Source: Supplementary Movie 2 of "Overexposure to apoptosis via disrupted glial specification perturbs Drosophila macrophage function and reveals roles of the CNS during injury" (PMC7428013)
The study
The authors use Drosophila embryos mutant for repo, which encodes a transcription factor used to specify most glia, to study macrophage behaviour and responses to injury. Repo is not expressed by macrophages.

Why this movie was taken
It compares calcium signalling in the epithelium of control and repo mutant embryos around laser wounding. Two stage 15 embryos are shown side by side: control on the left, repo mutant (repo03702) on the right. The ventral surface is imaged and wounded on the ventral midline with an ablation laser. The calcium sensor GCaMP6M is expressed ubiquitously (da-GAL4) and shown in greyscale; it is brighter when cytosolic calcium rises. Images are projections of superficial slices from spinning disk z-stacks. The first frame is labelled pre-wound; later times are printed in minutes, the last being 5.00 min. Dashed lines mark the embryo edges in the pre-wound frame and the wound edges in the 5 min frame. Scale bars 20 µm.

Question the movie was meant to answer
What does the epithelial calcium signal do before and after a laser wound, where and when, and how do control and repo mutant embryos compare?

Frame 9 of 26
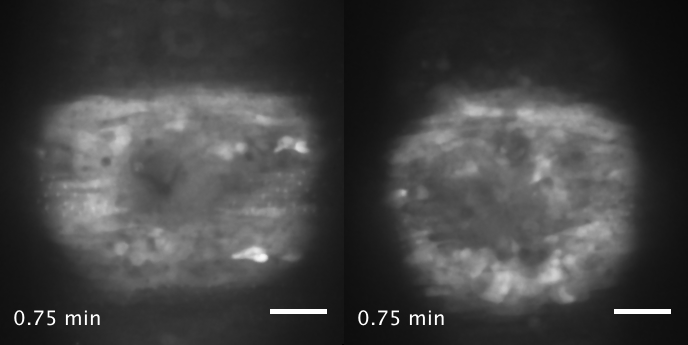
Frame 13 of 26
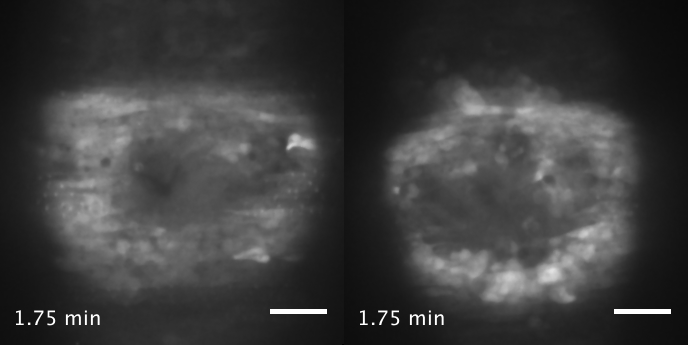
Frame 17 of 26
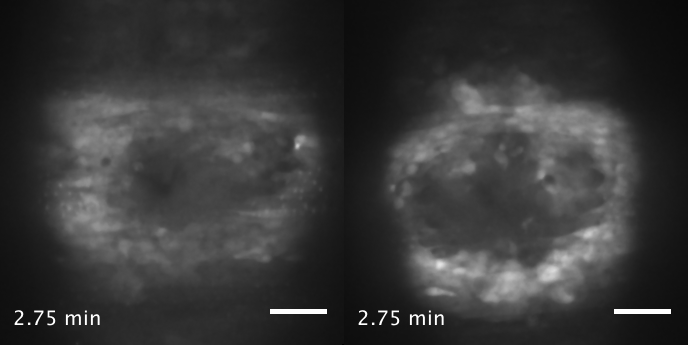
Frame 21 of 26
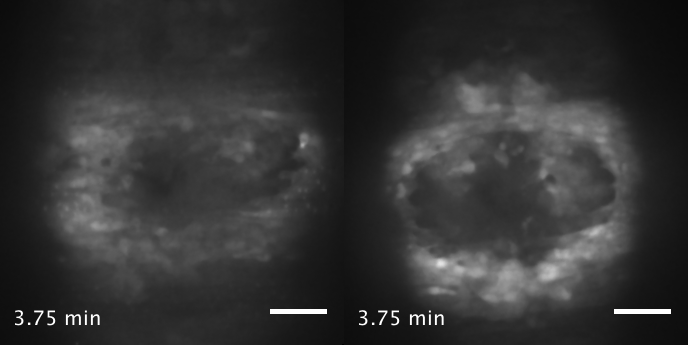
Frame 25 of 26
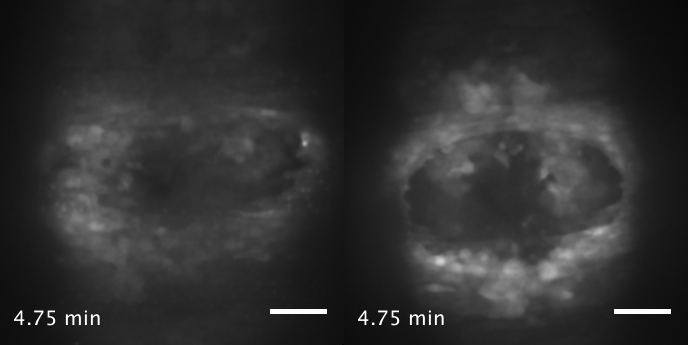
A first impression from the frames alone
A delayed calcium focus outside the patch resolves into two groups that roughly flank the midline. Seen: tissue outside the first patch brightens step by step from about 0.5-1 min, levels off near 3 min and then fades slightly. By frames 16-26 it forms two lobes about 17-20 µm apart with a darker gap near the embryo's centre line; the second lobe was already raised at the first post-wound image. Inference: a paired arrangement suits ventral nerve cord or other segmentally paired cells below the epidermis. A diffusible wound ligand could also produce a late, uneven epidermal response. Tissue moving into focus is not excluded, and no matching late focus is evident in the control.

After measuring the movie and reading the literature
Late calcium rise lights paired structures near midline
In one glia-defective fly embryo, two patches either side of the midline, just outside the tissue that flashed at wounding, slowly brightened over the next two to four minutes while the wounded skin beside them faded, and they roughly match a faint pair already visible before the wound.

What cannot be tested comes first: this movie is a projection of superficial slices from one repo embryo, without depth or cell markers. It can show that two places brighten late, not which cells they are or whether losing repo is the cause.

Laser wounding of the ventral embryo triggers an immediate epidermal calcium flash that then fades. In this repo embryo, two lobes just beyond the patch behave differently. The left rises from about 70 grey levels in the first 45 s to 104 at 3.5 min; the right, already raised at the first post-wound image, dips and then climbs from 70 to 88. The neighbouring ring falls from 164 to 91 and far lateral tissue barely changes. The bright edge advances 3-4 µm at the lobes only. The first reader's description stands, including the 17-20 µm spacing.

The lobes roughly match a faint pair visible before the wound, displaced by 2-3 µm. As a pair the match exceeds chance (0 of 300 random patches; 0.7% when the ring is excluded; one earlier null came within 0.01). The right body alone also does (1.3%); the left body alone does not (6.3%). So the apparent splitting probably reflects existing paired anatomy becoming bright.

A calcium rise in place is the best reading, about 70%. A landmark at the right lobe doubles its contrast. Against it, the anterior midline becomes somewhat sharper late on, and 4 of 8 small anterior spots gain contrast. Bright deep cells moving up, or a local focus change, therefore remain possible.

Nerve cord cells are a plausible identity, since the paper shows that neurons and glia there respond. But elav-labelled cells mostly peak at once, and in the depth-resolved control movie none of 24 along-axis sites rises late at any depth, although lateral sites do. Late spread in general is therefore ordinary; late midline spread was seen in 1 of 3 da>GCaMP embryos (1 of 1 repo, 0 of 2 control). That contrast is too small to credit repo, and the control half's paired clusters lie within or at the edge of its patch.

The paper prints the lobes unmarked in Fig. 7b, measures only the immediate response, finds a reduced deep response in repo, and shows later glial spread in a control (Fig. 8g). The nearest other paper, on the epidermal wave, reports 6.9 µm/s, far faster. What remains new is a local event in one embryo. Depth-resolved stacks with neural markers in several embryos of each genotype would decide.

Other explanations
1. Focus or depth change, including cells already calcium-high at depth moving into the superficial slices, 25%. For: tissue shifts a few pixels late; anterior texture correlation falls from 0.98 to 0.55; sharpness in the anterior midline region rises from 0.015 to 0.024, above its pre-wound 0.020; and of 8 anterior spots followed, 4 gained contrast (two strongly, 1.2 to 7.6 and 2.8 to 5.1, both near the lobes), 3 stayed flat, 1 fell. Against: sharpness in a lateral anterior region is unchanged overall (0.017 to 0.019) and far lateral brightness is flat, so a whole-field refocus is unlikely. The falling spot itself drifts about 14 px, so it is a poor fixed control. 2. Uneven late spread in the epidermis, by ligand or gap junctions, 25%. For: late epidermal spread is seen laterally in the control half (63 to 98) and at 0-5 µm in Movie 3. Against: those are at the lateral tips, with no along-axis rise in 24 of 24 sites; the lobes are rounded with a dark gap. 3. Macrophages, 5-8%: right depth, but in Movie 1 repo they lie mostly in a midline file with lateral lines about 45 µm away (by eye). A chance pair is not excluded. 4. Glow or saturation: rejected, since the ring halves while lobes rise. 5. repo effect: 1 repo against 2 control embryos, which cannot separate genotype from embryo or wound variation; the control half's obvious paired clusters lie within or at the edge of its patch, so that negative is not like for like.

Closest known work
Nearest outside paper opened: PMC3629559 (passages read): epidermal calcium wave in stage 15 embryos, 39 ± 4.8 µm from the wound margin at 6.9 ± 2.5 µm/s, ellipsoidal, via gap junctions. Same stage and wound site; that wave is over in seconds, whereas the lobes' edge moves 3-4 µm in about 2 min. PMC7428013 (source; opened): same embryo and imaging; reports neural responses and later spread along glia, not this late midline pair. PMC8706492 (abstract opening only): review of calcium in neurons and remote glia after axotomy. The pupal notum second expansion attributed to Growth-blocking peptides and Mthl10 is from memory; searches did not return the primary paper, so it is an untested lead. Left as new: only the late timing and midline-flanking placement in this one embryo.

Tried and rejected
First-difference statistics in a check were invalid (unsigned integer wrap), redone in a check. Glow from the ring: rejected. Whole-field refocus: unlikely, but local depth change near the midline is NOT rejected. Matching midline rise in the control half or Movie 3 (0 of 24 sites; the same measurement finds lateral rises): none. Symmetrical late pair at the lower end of the repo wound: only a small rise. Pair matching before about frame 15 is dominated by the bright ring and does not locate the pair. Left body alone fails the chance test (6.3%). An earlier draft gave the right pre-wound body as the small bright spot at (83,517), which is only its upper part, and called the offset steady; it drifts by about 3 px. Late patches in Movie 4 are small groups of peripheral cells, not a midline pair, and are not counted as repeats.

